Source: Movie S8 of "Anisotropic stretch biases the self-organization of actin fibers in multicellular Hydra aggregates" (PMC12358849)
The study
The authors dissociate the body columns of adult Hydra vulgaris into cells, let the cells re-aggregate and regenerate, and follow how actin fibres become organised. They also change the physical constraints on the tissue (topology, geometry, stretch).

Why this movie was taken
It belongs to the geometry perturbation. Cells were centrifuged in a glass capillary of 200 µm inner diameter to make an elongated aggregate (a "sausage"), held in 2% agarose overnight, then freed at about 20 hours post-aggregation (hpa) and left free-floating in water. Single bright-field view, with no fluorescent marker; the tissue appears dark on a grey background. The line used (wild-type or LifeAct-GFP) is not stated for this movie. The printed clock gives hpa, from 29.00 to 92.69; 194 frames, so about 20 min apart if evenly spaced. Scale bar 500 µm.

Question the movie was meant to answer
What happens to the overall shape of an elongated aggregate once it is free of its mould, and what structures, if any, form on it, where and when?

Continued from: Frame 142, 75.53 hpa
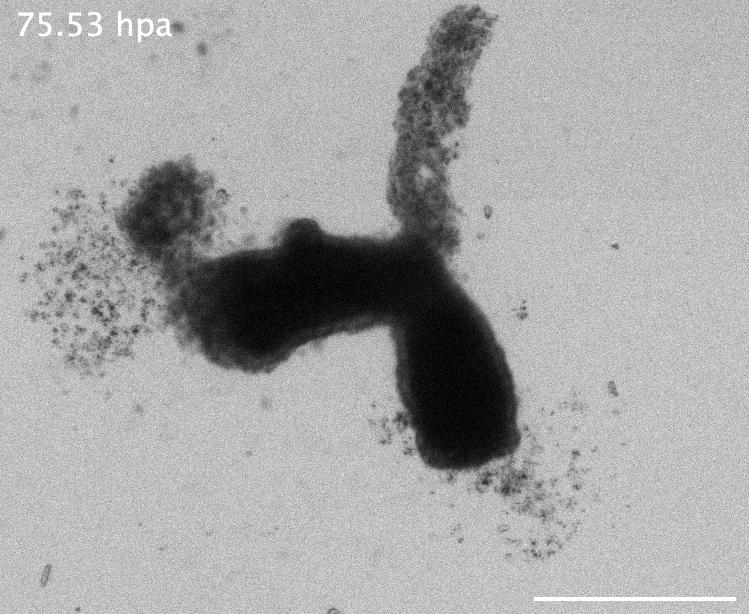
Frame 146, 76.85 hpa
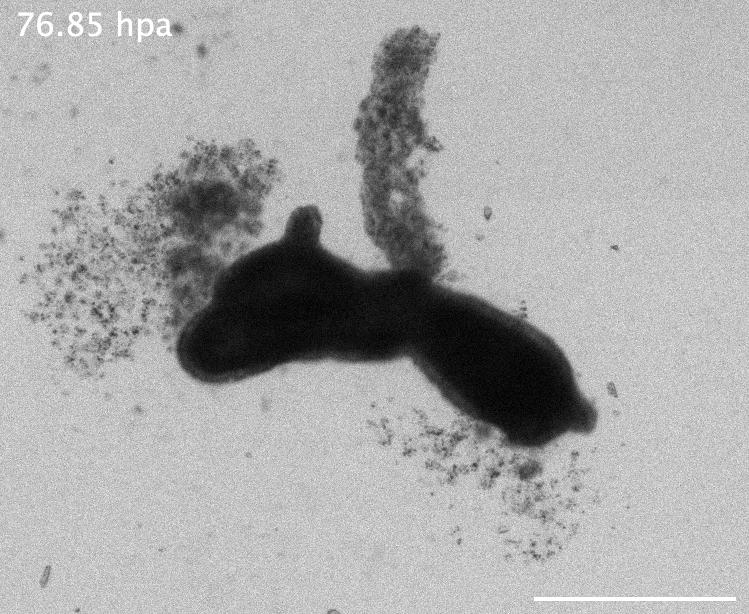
The aggregate recovers from its latest fold, and both outgrowths return where they were, so they behave like lasting tissue structures that contract and re-extend. The neck opens partly by 75.86 hpa, closes somewhat at 76.19, then opens again, restoring the span from about 0.9 to 1.05 mm. Such back-and-forth bending fits repeated contraction and relaxation of the epithelial muscle fibres.

The side tentacle bud lengthens from a 50 µm bump to a round-tipped finger of about 100 µm, recovering its earlier length without net growth. At the spindle's far end, the nub reappears by 75.86 and persists through the partial refolding. By 76.85 it stands out as a blunt projection roughly 70 µm wide, strengthening the case for a second bud, although no mouth is visible at either site.

The slender arm's end is smooth and rounded again, so its raggedness was mostly clinging discharge or defocus, not a disintegrating wall. The expelled mass beside it keeps loosening into granules, as dead cells and mucus would.

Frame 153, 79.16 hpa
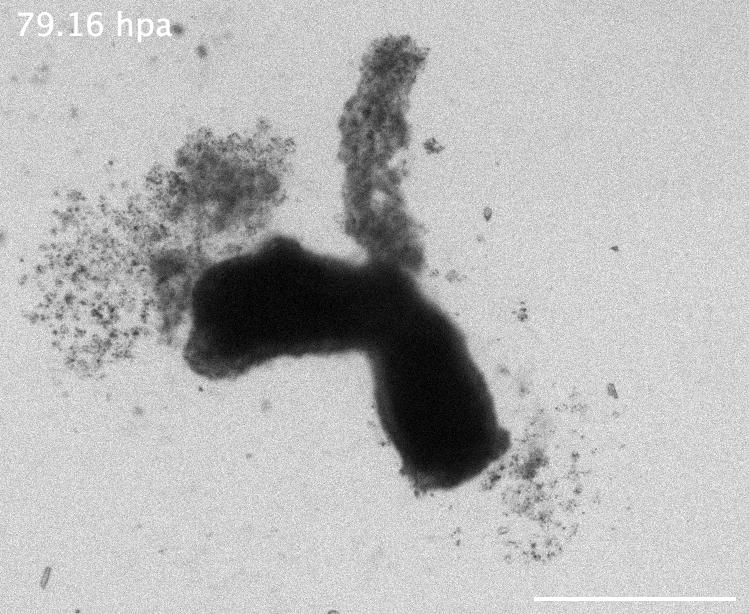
The aggregate folds at its neck twice more, and the second fold comes with a shortening that also draws in both buds. The body extends to about 1.1 mm by 77.51 hpa, bends to 0.9 mm at 77.84 with the mid-body lifting out of focus, and reopens by 78.17. Both buds remain recognisable through that fold, so bending alone does not erase them.

At 79.16 the span drops to about 0.87 mm, the slender arm shortens and the spindle's end flattens. Neither arm widens, and projected area falls by about a tenth, so the body has probably contracted while losing some fluid or tilting. The side tentacle bud shrinks to a low bump about 40 µm high and the spindle's nub to a corner. Simultaneous retraction of distant buds suggests a coordinated contraction. In adult Hydra, spontaneous contraction bursts need nerve cells, and gap junctions between epithelial cells spread the contraction (PMC3882753). A roll could exaggerate it.

The slender arm's end is again pale and ragged, as at 75.53 when both buds also shrank. Contraction may therefore be crumpling the wall or forcing cells out, which the earlier explanation of clinging discharge or defocus underplayed.

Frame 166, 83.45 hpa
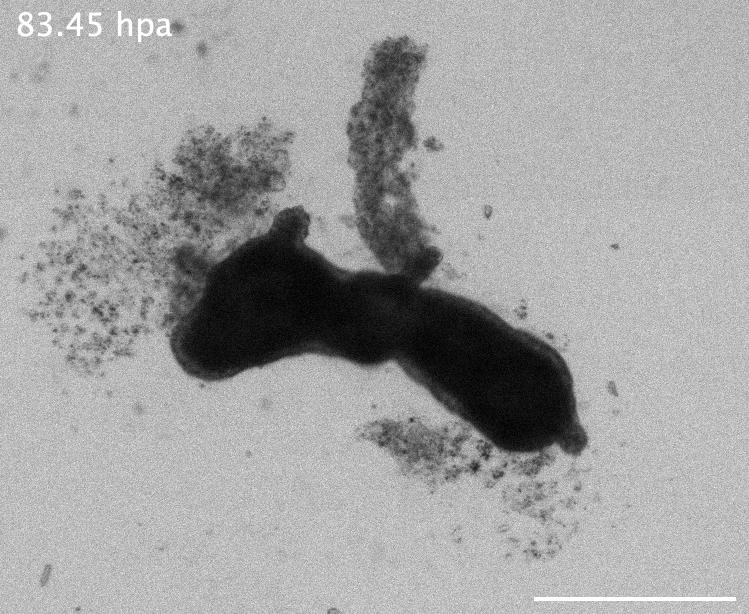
The aggregate stays folded for more than an hour before it straightens, and both distant outgrowths re-extend, supporting the idea that they are contractile buds. The span remains at 0.83 to 0.93 mm through 80.81 hpa, deepest at 80.48, then recovers to about 1.05 mm by 81.47. The side tentacle bud regrows from a low bump as a short knob at 79.49; by 81.80 it is briefly a slim, speckled finger of about 130 µm, then shortens to about 90 µm, with no clear net growth. The spindle's nub becomes indistinct in the deepest fold, then holds a rounded tip, about 70 µm wide, from 81.14. Two buds at opposite ends could reflect two head-forming sites, but no mouth is visible.

In the deepest fold a clump gathers on the spindle's flattened end; by 80.81 it has come away as a ball about 120 µm wide, which loosens into granules. Contraction has probably squeezed out dead cells, although no opening is resolved.

A dark knob beside the strand's base, near the neck, stands out from 79.49, right after the whole-body contraction, and stays prominent after straightening. It may therefore be a third bud, or dense debris, rather than wall raised by bending. The slender arm, about 290 µm across, is now wider than the spindle, at about 270 µm, although it was the thinner one around 60 hpa.

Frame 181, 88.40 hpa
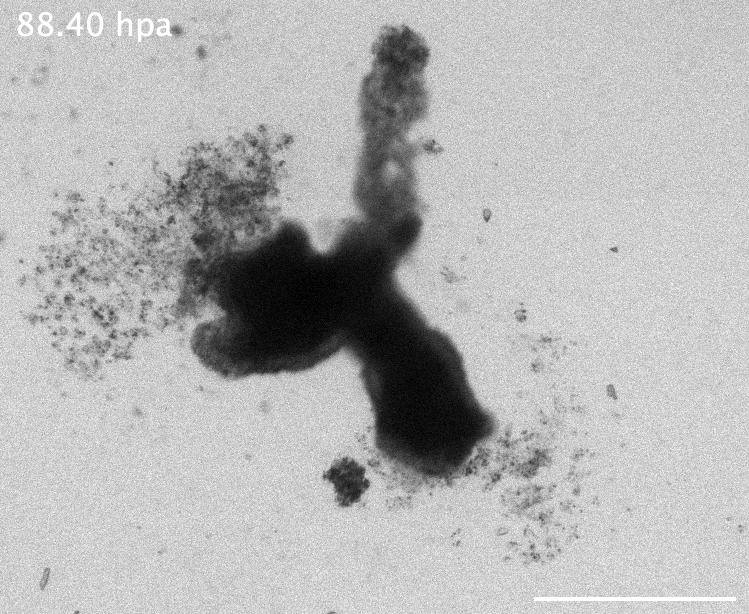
The aggregate keeps flexing at its neck for more than four hours, then contracts as a whole and draws in both distant buds, as at 79.16 hpa. It folds to about 0.87 mm at 84.11 and reopens to more than 1.05 mm by 84.77; afterwards the span varies between about 0.93 and 1.08 mm until 88.07. The spindle's nub stands out on a narrowed base throughout, including in the fold, so it is a stable tissue structure, though neither bud clearly lengthens.

By 88.40 the span falls to about 0.85 mm, the mid-body lifts and both arms shorten. The side bud becomes a blurred, rounded bump and the nub a corner. Repeated joint retraction supports coordinated muscular contraction, although tilting contributes. The slender arm's end again splits at a notch, probably a contraction fold.

A blurred point about 50 µm long appears on the neck's inner side at 87.74 and is gone at 88.07. At 88.40 a compact, granular ball, about 100 µm wide, lies near the spindle's tip. The ball may be newly expelled cells, or older debris swept together by the arm.

The knob at the strand's base persists, but looks granular in straighter postures and smooth when the mid-body lifts, so its identity remains open.

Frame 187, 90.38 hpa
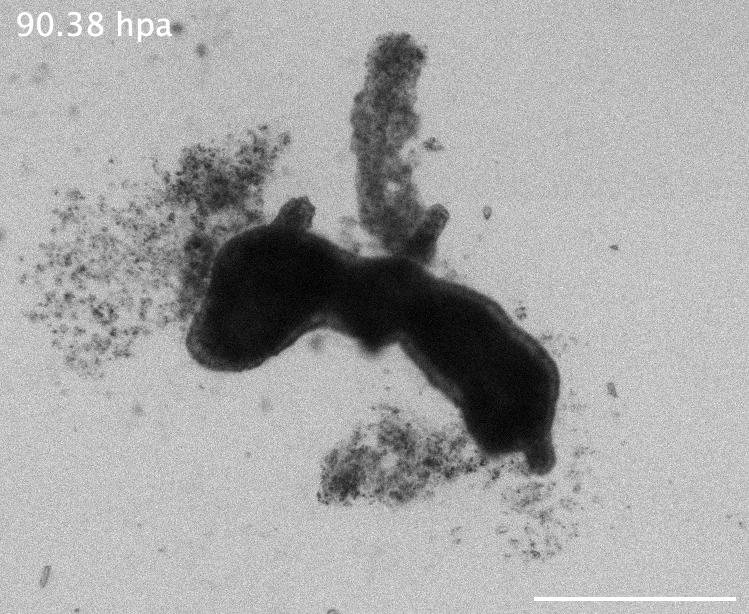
The aggregate relaxes from its whole-body contraction, and the knob at the strand's base now looks like a third tentacle bud. From 88.73 hpa it projects as a smooth, round-tipped finger beside the granular strand. It shortens at 89.72 and extends again by 90.05, reaching about 120 µm, so it is very probably contractile tissue; debris or raised wall now fits poorly.

The spindle arm swings out and back twice at the neck before straightening by 90.38, restoring the span from about 0.8 to 1 mm. The side bud recovers to about 80 µm, and the spindle's nub becomes a distinct finger of about 70 µm. Three separated outgrowths could reflect more than one head-forming site, but no mouth is visible. The small point on the neck's inner side returns only on straightening, so it may be a fold.

The slender arm's notch smooths out, confirming a contraction fold. The compact ball loosens into granules, supporting recent cell expulsion. A paler rim, probably ectoderm, is clear along both arms.

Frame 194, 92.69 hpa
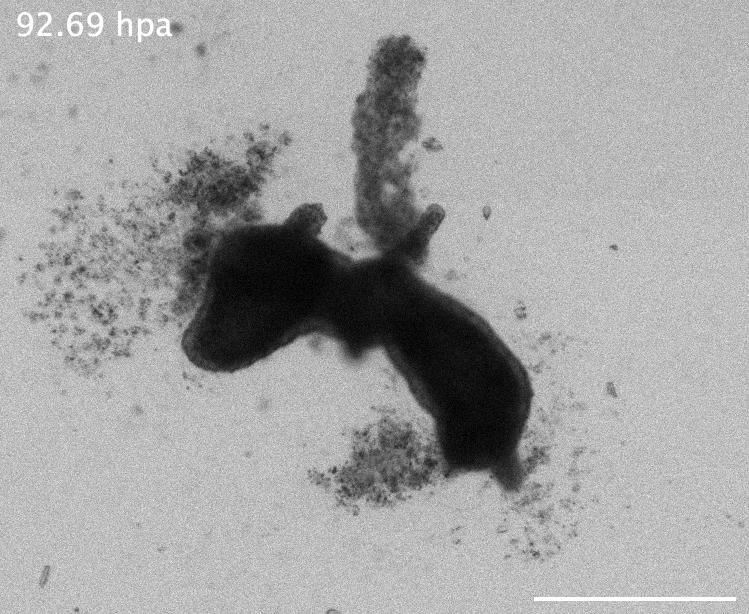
The aggregate keeps its elongated form to the end of the movie, and an outgrowth on the neck's inner side now looks like another tentacle bud. As the body extends to over 1.05 mm by 91.04 hpa, that small point lengthens into a blurred finger of roughly 100 µm. It is gone when the neck folds, with the span at about 0.91 mm at 91.70 and 0.86 mm at 92.03, then returns on straightening at 92.36. My earlier reading of a fold now fits poorly, though contraction, turning or being hidden by the fold could each explain its disappearance.

The third bud persists throughout, reaching about 150 µm as a slim, speckled, parallel-sided finger on the opposite side of the neck. This pair could mark a head-forming region in mid-body, although no mouth is visible. The side bud retracts and recovers, while the spindle's nub persists; a second bump beside it shows only at 90.71 and 91.04.

The once slender arm, about 310 µm across, has become the thicker one, and the spindle has slimmed to about 260 µm. Fluid may have passed across the neck from one cavity to the other, or each arm may simply have changed its own filling. Separated outgrowths suggest multiple organising sites, but bright-field cannot show Wnt signalling or fibre alignment.

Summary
The aggregate is a contractile body rebuilding epithelial organisation and, probably, head structures from mixed cells. From 29 to 31 hpa it is a smooth, bent rod up to 1.2 mm long, and pale patches suggest fluid spaces within. Puffs of cells leave one end from 31.31 hpa and the other from about 35 to 38. During the first series the body shortens to about 1 mm, loses about a quarter of its projected area and darkens, as expected if its cavities partly empty. One arm refills until 46.49, then collapses as the body contracts and buckles by 47.15; a strand of debris leaves the mid-body by 47.81. That arm swells again and slims, and a neck persists between the two arms.

From about 60 hpa outgrowths appear: a side knob, a nub at the spindle's end (65.30), a knob beside the strand (79.49, a clear finger by 88.73) and another on the neck's inner side (87.74, longer by 91.04). The body bends and contracts reversibly, probably through its epithelial muscle fibres. The span never falls below 0.92 mm between about 48 and 65.6 hpa, but does so repeatedly afterwards. Both early outgrowths shorten and re-extend with some of these contractions.

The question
The movie answers the shape question clearly for this one aggregate: after some shortening, it stays elongated through 92.69 hpa, and each fold or contraction reverses (47.15 to 50.45; 65.96 to 66.29). Its two arms trade thickness, though: the slender one widens from about 275 to 310 µm while the spindle slims from about 285 to 260 µm. Shape before 29 hpa, including the first nine hours after release, is not shown.

The structures are answered partly. Tentacle-like buds form on one arm's flank (about 60; clear by 67.94), at the other arm's end (65.30; distinct at 76.85) and on both sides of the neck (79.49-92.69). The flank and strand-side buds are most convincing; the inner neck bud is least certain. All stay short, at most about 150 µm. No mouth or foot is recognisable, and bright-field cannot show fibre alignment or establish a body axis.

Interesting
1. Buds form at separate sites instead of one ring, including mid-body. A fixed sausage at 4 days (Movie S9) also carries outgrowths at several places, so this specimen is probably not odd. But the unmoulded aggregate in Movie S1 likewise grows tentacles at both ends and on its side, so elongation need not be the cause; several head organisers may form in aggregates of either shape. I am confident of the separate sites, not of the cause. A Wnt3 reporter, in aggregates of different lengths but equal cell number, would test this.

2. The distant side bud and spindle nub shorten together in some contractions (68.27, 75.53, 79.16, 88.40) and then recover, while other folds leave both extended. Electrical coupling or a re-formed nerve net may already join the arms across the neck. In adult Hydra, spontaneous contraction bursts come 7 to 10 times an hour and disappear without nerve cells (PMC3882753), so frames 20 minutes apart miss most events at that pace and cannot give a rhythm. I am moderately confident, since tilting contributes. Faster calcium imaging in epithelium and neurons, with nerve-depleted aggregates, would separate these.

3. The mid-body expels debris by 47.81, and about 32 hours later a knob that becomes a bud stands beside that strand's base. In regenerating tissue fragments, ruptures open at foci of the actin fibres, mainly at the future head (PMC11925399), so the same site might favour both; or both might simply lie at the weak neck. This is speculative, resting on one aggregate. Puncturing the wall locally and mapping later Wnt3 expression and buds would test it.

